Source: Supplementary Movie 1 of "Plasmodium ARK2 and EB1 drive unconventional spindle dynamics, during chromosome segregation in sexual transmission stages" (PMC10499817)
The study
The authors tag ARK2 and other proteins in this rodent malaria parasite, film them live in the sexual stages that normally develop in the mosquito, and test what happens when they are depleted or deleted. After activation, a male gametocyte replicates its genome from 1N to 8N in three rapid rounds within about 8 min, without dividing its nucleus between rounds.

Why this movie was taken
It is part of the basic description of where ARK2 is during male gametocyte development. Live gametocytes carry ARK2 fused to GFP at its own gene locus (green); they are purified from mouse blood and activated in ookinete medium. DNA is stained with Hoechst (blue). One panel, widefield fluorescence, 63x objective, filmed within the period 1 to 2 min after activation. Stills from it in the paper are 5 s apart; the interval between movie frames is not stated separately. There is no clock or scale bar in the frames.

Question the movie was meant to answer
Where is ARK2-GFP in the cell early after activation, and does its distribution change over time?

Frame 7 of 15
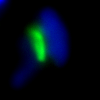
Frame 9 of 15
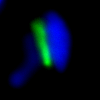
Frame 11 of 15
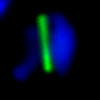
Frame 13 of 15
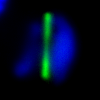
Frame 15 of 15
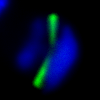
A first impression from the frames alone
ARK2 leaves the middle while the rod is still lengthening and ends up in two opposed arms, not two polar dots. Seen: the rod is continuous in frames 9 to 11, has a dim middle by frames 12 to 13, a narrow bridge in frame 14 and only a trace between two arms in frame 15. The minimum forms close to the midpoint. Each arm stays long, close to two-fifths or more of the structure, and does not contract toward its tip. Known: many Aurora B-type kinases move to the central spindle in anaphase, whereas Aurora A-type kinases favour poles and polar microtubules. Inference: ARK2 behaves like a half-spindle protein that is lost from, or never loaded onto, the central overlap. Bleaching or display scaling would not empty only the centre. This most directly answers the movie's question about changing distribution.

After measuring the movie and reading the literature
Malaria spindle rod parts into two halves
The kinase-coated rod in this dividing malaria parasite nucleus does thin and part in the middle as it lengthens, but the source paper already shows and names this split into two halves, and in other cells the halves go on to shrink toward dots.

The test that would settle the cause, tubulin and ARK2 filmed together at parting, is not in any movie. What follows separates what is seen from what is inferred.

Seen. In this male gametocyte ARK2 grows from a spot into a rod, which then parts in the middle. From frame 9 to 15 the rod lengthens from 46 to 76 pixels and the middle, relative to the ends, falls from 0.87 to 0.10, with its minimum near the midpoint from frame 10. Frames are individually rescaled and clipped, so total ARK2 cannot be followed and the last gap may look too empty; a thin bridge remains in frame 14. Middle loss occurs in 5 of 5 ARK2 spindles in four movies; it is nearly complete in 4, while Movie 4 stops at 0.17.

The ending, two arms and not two dots, depends on where filming stops. Arms already shorten here, from 29 and 28 to 18 and 25 pixels. In 3 of 3 spindles filmed past parting they become compact ends. In Movie 2 the arms are short as soon as the middle empties, and the minimum is often off-centre, so long arms are not general.

Inferred. ARK2 had been on the centre: the middle third held 0.30-0.34 of the signal in frames 9-12. EB1, a coat of these spindle microtubules in a separate study, also loses its middle, from 0.90 to 0.03 in the one opened movie that reaches parting, and again in Supplementary Fig 8E. I therefore favour separation into two half-spindles carrying ARK2 (about 75%). Sliding of fixed arms alone fails in frames 11-14 and for EB1, so shortening or unloading must contribute. Selective unloading remains open: ARK2 leaves the middle before NDC80 in 2 of 2 cells, though the order reverses in Movie 5 frame 6, and NDC80 is not a microtubule marker.

Known. Fig 2B prints this very sequence as division into two halves. Supplementary Figs 2G-H, 4B and 4D show later rounds and the dots, and the text gives ARK2 a slight lead over NDC80. The nearest earlier paper describes NDC80 bridges separating into two halves, shorter rods, then foci; kinesin-5 is described alike. Tubulin images show mainly intact spindles. What remains is a measurement of a reported event, so I score it low.

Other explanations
1. Selective ARK2 unloading from a persisting microtubule bridge, about 18%; could act together with the main explanation. FOR: ARK2 middle/end is below NDC80's in 12 of 12 frames 6-17 of Movie 4 and in 5 of 5 frames 1-5 of Movie 5 (frame 3: 0.23 against 0.69); 2 of 2 cells. AGAINST: in Movie 5 frame 6 the order reverses (0.10 against 0.04); NDC80 marks kinetochores and already occupies the middle; mCherry and GFP differ in bleaching and thresholds, with up to 135 saturated red pixels in Movie 4; EB1 also leaves the middle. Decisive test (tubulin with ARK2) not available.
2. ARK2 never loaded on the centre, under 2%. AGAINST: middle third 0.30-0.34 in frames 9-12.
3. Bleaching or display scaling alone, under 2%. AGAINST: only the centre is lost, 5 of 5 spindles; scaling may exaggerate emptiness.
4. Middle out of focus, about 3%. AGAINST: bridge narrows, repeats; no z-stack to exclude it.
5. Uniform stretching, under 2%. AGAINST: length rises 1.3-fold (frame 11 to 15) while the relative middle falls about 7-fold.

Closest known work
Nearest: PMC7340582 (NDC80, P. berghei, opened): 'separation of the two halves of the bridge to produce two shorter linear rods that then contracted to two clear single foci'. Same geometry and order; differs in protein (kinetochore).
PMC10499817 (source, opened): the same ARK2 sequence, shown and named; the middle is not quantified.
PMC7591757 (kinesin-5, P. berghei, opened): same wording for a spindle motor, co-localised with tubulin on bridge and foci.
PMC10199041 (EB1, opened): focus elongates by 2 min and splits by 3 min; EB1 covers full-length spindle and hemispindle microtubules. Different protein, largely fixed cells.
PMC6786531 (kinesin-8X, opened): spindle then poles; passages read do not describe arms.
PMC8789139 (expansion microscopy, opened): passages read did not settle tubulin at parting.
PMC13439184 (ARK1, opened): no match for my terms, including ARK2.
PMC9018073 (fission-yeast midzone, search abstract only): sliding reduces overlap unless growth compensates.
Left as new: only the numbers for the middle, arms and ARK2-NDC80 order.

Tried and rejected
Pure sliding of two fixed arms: matches frames 9-10, underpredicts frames 11-13, overpredicts frame 14, fails for EB1.
Total intensity to separate loss from movement: invalid, frames are rescaled.
NDC80 as a stand-in for microtubules: rejected, it marks kinetochores.
Movie 10 as a splitting control: ends too early.
'Long arms' as a general feature: fails in Movie 2 (poles there were seeded by hand and refined to local maxima, lines are straight, so bowed bridges may read low in the middle and the exact ratios are rough).
Automatic 'arm length' in unsplit frames has no meaning and was not used.

